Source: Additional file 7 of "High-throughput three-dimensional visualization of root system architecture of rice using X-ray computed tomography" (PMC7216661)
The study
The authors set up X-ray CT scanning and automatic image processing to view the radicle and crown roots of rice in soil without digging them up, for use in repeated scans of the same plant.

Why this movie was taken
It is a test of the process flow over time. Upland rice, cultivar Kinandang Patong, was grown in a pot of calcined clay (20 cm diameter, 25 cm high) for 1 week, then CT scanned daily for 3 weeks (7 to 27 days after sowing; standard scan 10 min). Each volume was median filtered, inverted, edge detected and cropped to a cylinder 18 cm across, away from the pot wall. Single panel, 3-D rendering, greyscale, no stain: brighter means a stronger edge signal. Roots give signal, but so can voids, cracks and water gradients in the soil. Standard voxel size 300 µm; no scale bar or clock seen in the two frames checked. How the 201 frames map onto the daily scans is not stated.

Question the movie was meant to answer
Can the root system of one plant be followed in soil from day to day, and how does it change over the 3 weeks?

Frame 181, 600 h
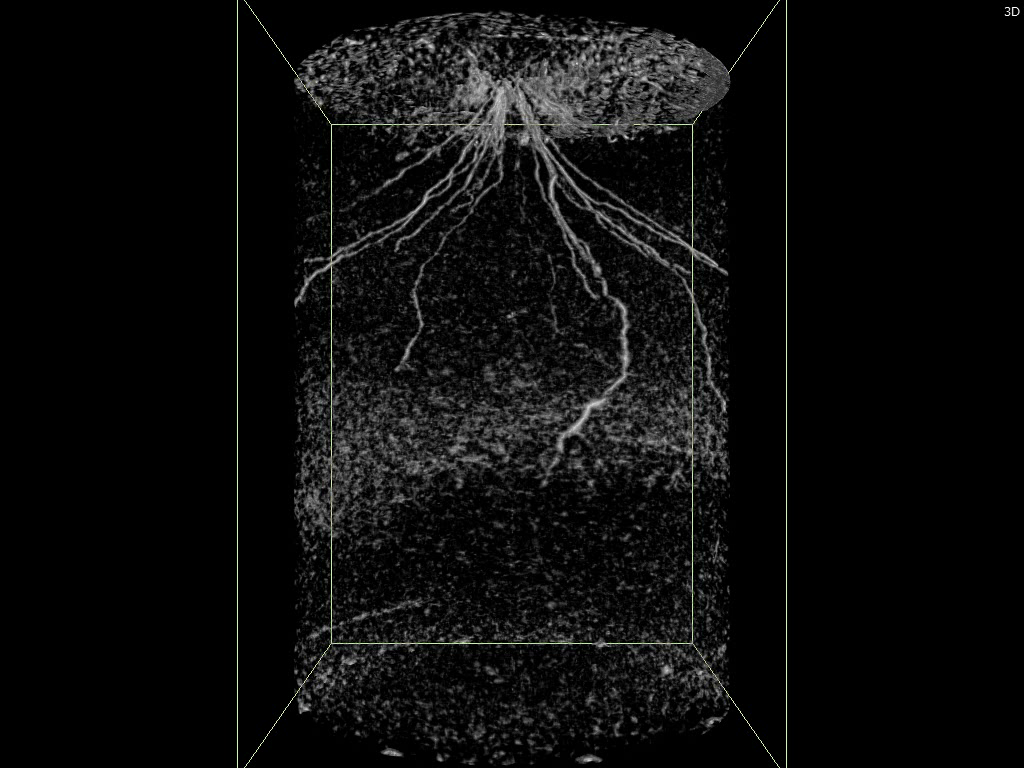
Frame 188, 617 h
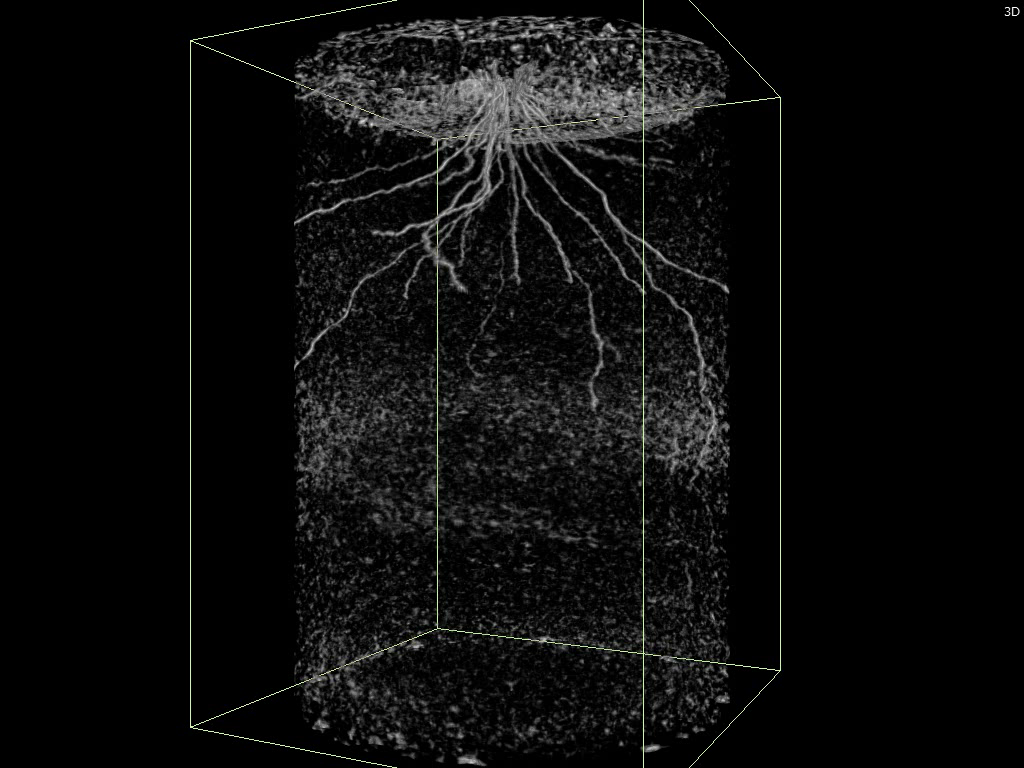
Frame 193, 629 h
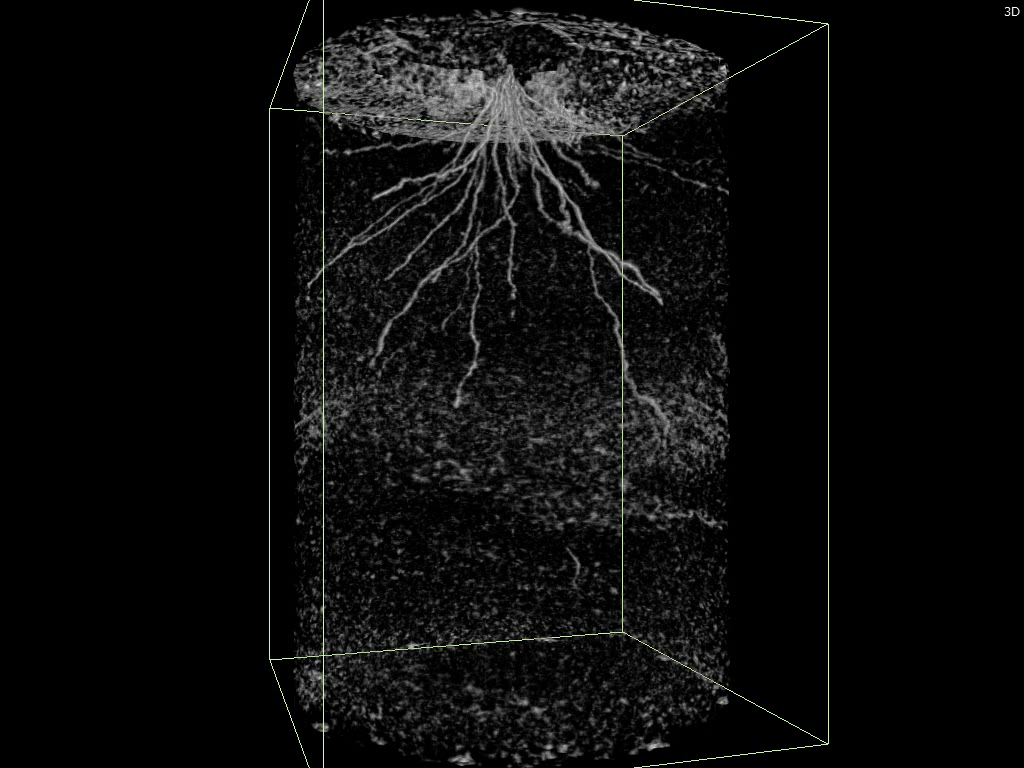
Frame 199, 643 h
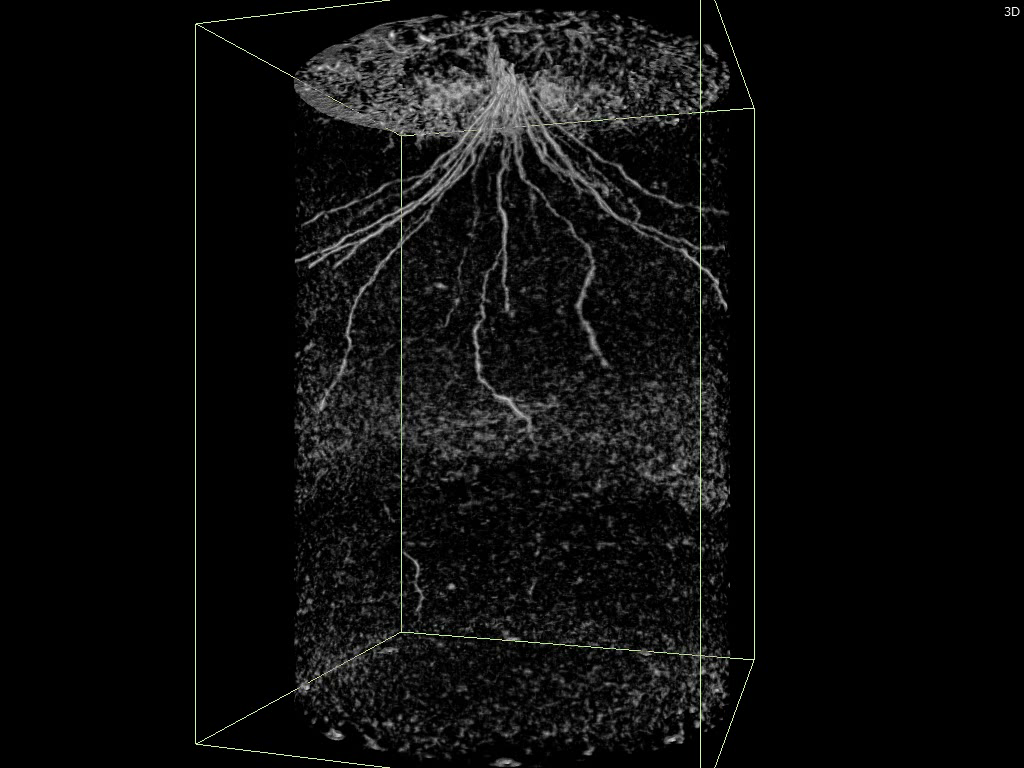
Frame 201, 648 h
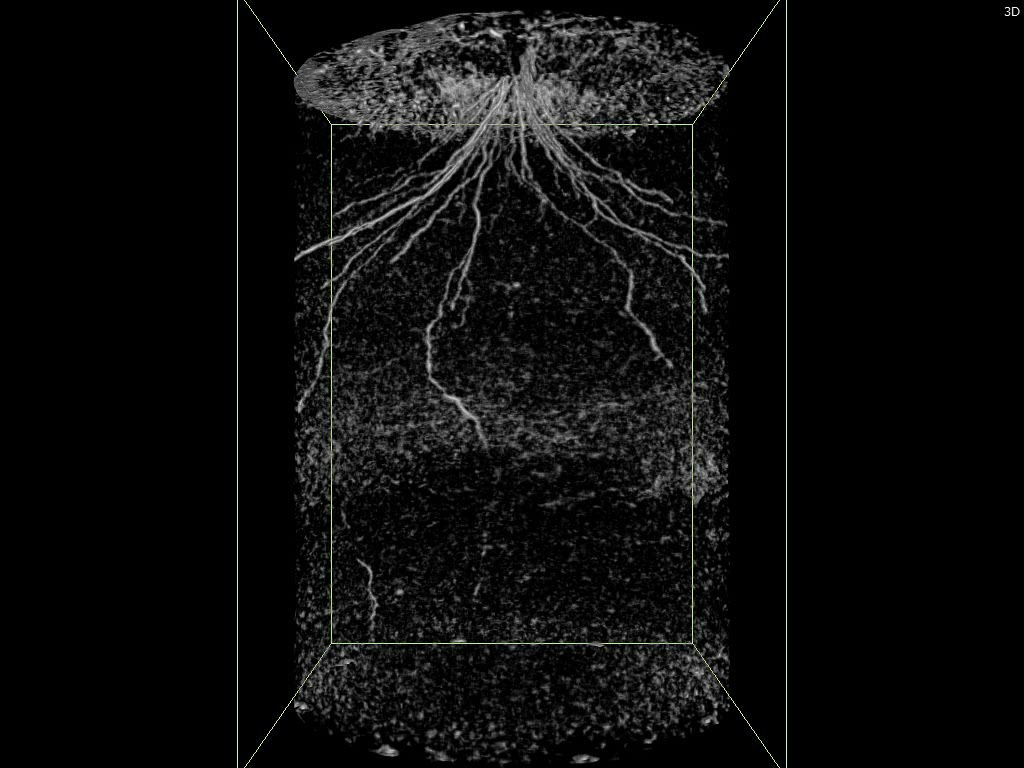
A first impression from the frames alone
A root-like strand enters the deep scanned volume late, and its parent is not clearly the second deep root. Frames: no strand is seen at 600 h. A faint curve is present at 617 h, distinct at 629-634 h and longer at its lower end by 643-648 h. It turns with the pot, and its wide swing places it near the cylinder side. New point against the notes: at 634 h, my rough reading of positions puts its azimuth about midway between the exits of the second deep root and the deepest root, some 30-40 degrees from each. Both of those bend away from it at their ends. The notes' choice of the second deep root is therefore not favoured by azimuth, and any root that left the crop higher up is a candidate. The second root met the side at about 456 h just past half depth; about 1 cm a day outside the crop would bring it here on time, so timing fits but does not identify it. Inference: crown roots may carry on down the pot wall unseen, so the late plateau of the traced axes underestimates rooting depth.

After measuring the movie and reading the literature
Root-like strand reappears near the pot's bottom
In the last three daily scans of one potted rice plant, a root-like strand comes into view at the edge of the scanned soil low in the pot and lengthens downward, probably a root returning from the unscanned rim, though which root it belongs to cannot be told.

No uncropped volume or excavation is available, so it cannot be proved that the strand is a root or which root it joins. What follows is one strand in one plant.

Rice crown roots in this pot fan outward, and many leave the scanned 18 cm cylinder before the experiment ends. The question is whether a strand that appears late and deep is one of them coming back into view.

It is there. Once the camera and the turning of the pot are modelled, the strand focuses to a single place, 81-94% of the way down and roughly 2-5 mm inside the crop edge. In a blind scan it is the top peak in 2 of 2 late windows (11.7 and 13.0 robust SD) and in 0 of 8 earlier ones, whose best false peaks reach 8.3. It lengthens by about 13 mm between days 26 and 27.

Two details of the first reading change. The movie seems to blend 21 daily volumes, so the 'faint' strand at 617 h is mostly two days mixed. And a short piece higher on the same line, at the crop edge, is already weakly visible on day 25, the time said to show nothing. No signal joins it to the strand. The pieces appear from top to bottom, as a growing root would, but a front of tissue becoming visible would look the same.

Which root? The claimed azimuth, midway between the two deep roots, is correct. But the deepest root's visible end lies well inside the crop, whereas the second root's end lies at the edge. That leaves the second root, toward which the strand slants but which would have had to slow to about 1.1 cm a day, and a root that left higher up on days 19-20, only 12 degrees away, whose speed fits. I cannot choose, and undetected roots remain possible.

A fainter line below the deepest root on day 27 would suggest visibility lost inside the crop. After the wider control scan it is no stronger than the largest false peaks, so it is only a lead.

The general point is acknowledged. The paper says many tips passed beyond the imaging scope and that wall-touching roots were trimmed; a later paper from the group says the rootbound part is not visualised, and another that roots change direction at the wall. Fig. 3c and Additional files 3-4 show two similar deep strands in one other plant, without comment. What is added is the dated entry and position of one strand. How much rooting depth is missed was not measured.

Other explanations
1. Crack, void or water line (about 5%). For: the method shows voids and water gradients, and false peaks up to 8.3 SD occur. Against: those I inspected form near-horizontal bands; this is thin, steep, lengthens downward and scores 11.7-13.0.
2. Rendering or blending artefact (about 2%). Against: focuses to one 3-D position in two daily volumes and is absent at identical viewing angles 40 and 80 frames earlier.
3. Root already in place that became visible late, through tissue maturation, air filling or drying (about 15-20%; can be true together with the best explanation). For: the paper says roots become bolder with time. Against: orderly top-to-bottom appearance, which a visibility front could also give. Not separable here.
4. Deepest root as parent. Against: 40 degrees away and its visible end is inside the crop.
5. Lateral root. Laterals are below the paper's stated detection limit for this setup, so unlikely.

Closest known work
Nearest: PMC8390230 (RSAtrace3D, passages opened). Same group, pot and crop; says only an 18 cm cylinder of a 20 cm pot is visualised, to exclude wall-touching roots, and that the 'rootbound' part is not visualised. Left as new: the dated, located re-entry of one strand.
PMC11106967 (passages opened): same cultivar, pot size and crop; roots touching the wall change direction. No isolated deep strand in the passages read.
PMC9733169 (passages opened): same crop, to eliminate roots that changed direction at the wall; no re-entry in the passages read.
PMC8034080 (Rootine v.2, passages opened): deals with roots along the pot wall in segmentation.
PMC4165221 (passages opened): pot-size effects in MRI, not this phenomenon.

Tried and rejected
Opposite rotation sense: out of focus. Blending artefact: rejected by identical-view windows. Deepest root as parent: disfavoured by radius, with the second root's end as positive control. Choosing between the two remaining parents by azimuth, slant, path length and speed: they conflict. Second strand as a firm finding: withdrawn after the wider control scan. Signal in the gap: none. Frames 1-105 were not blind-scanned. A check gave no output and was rerun as a check.

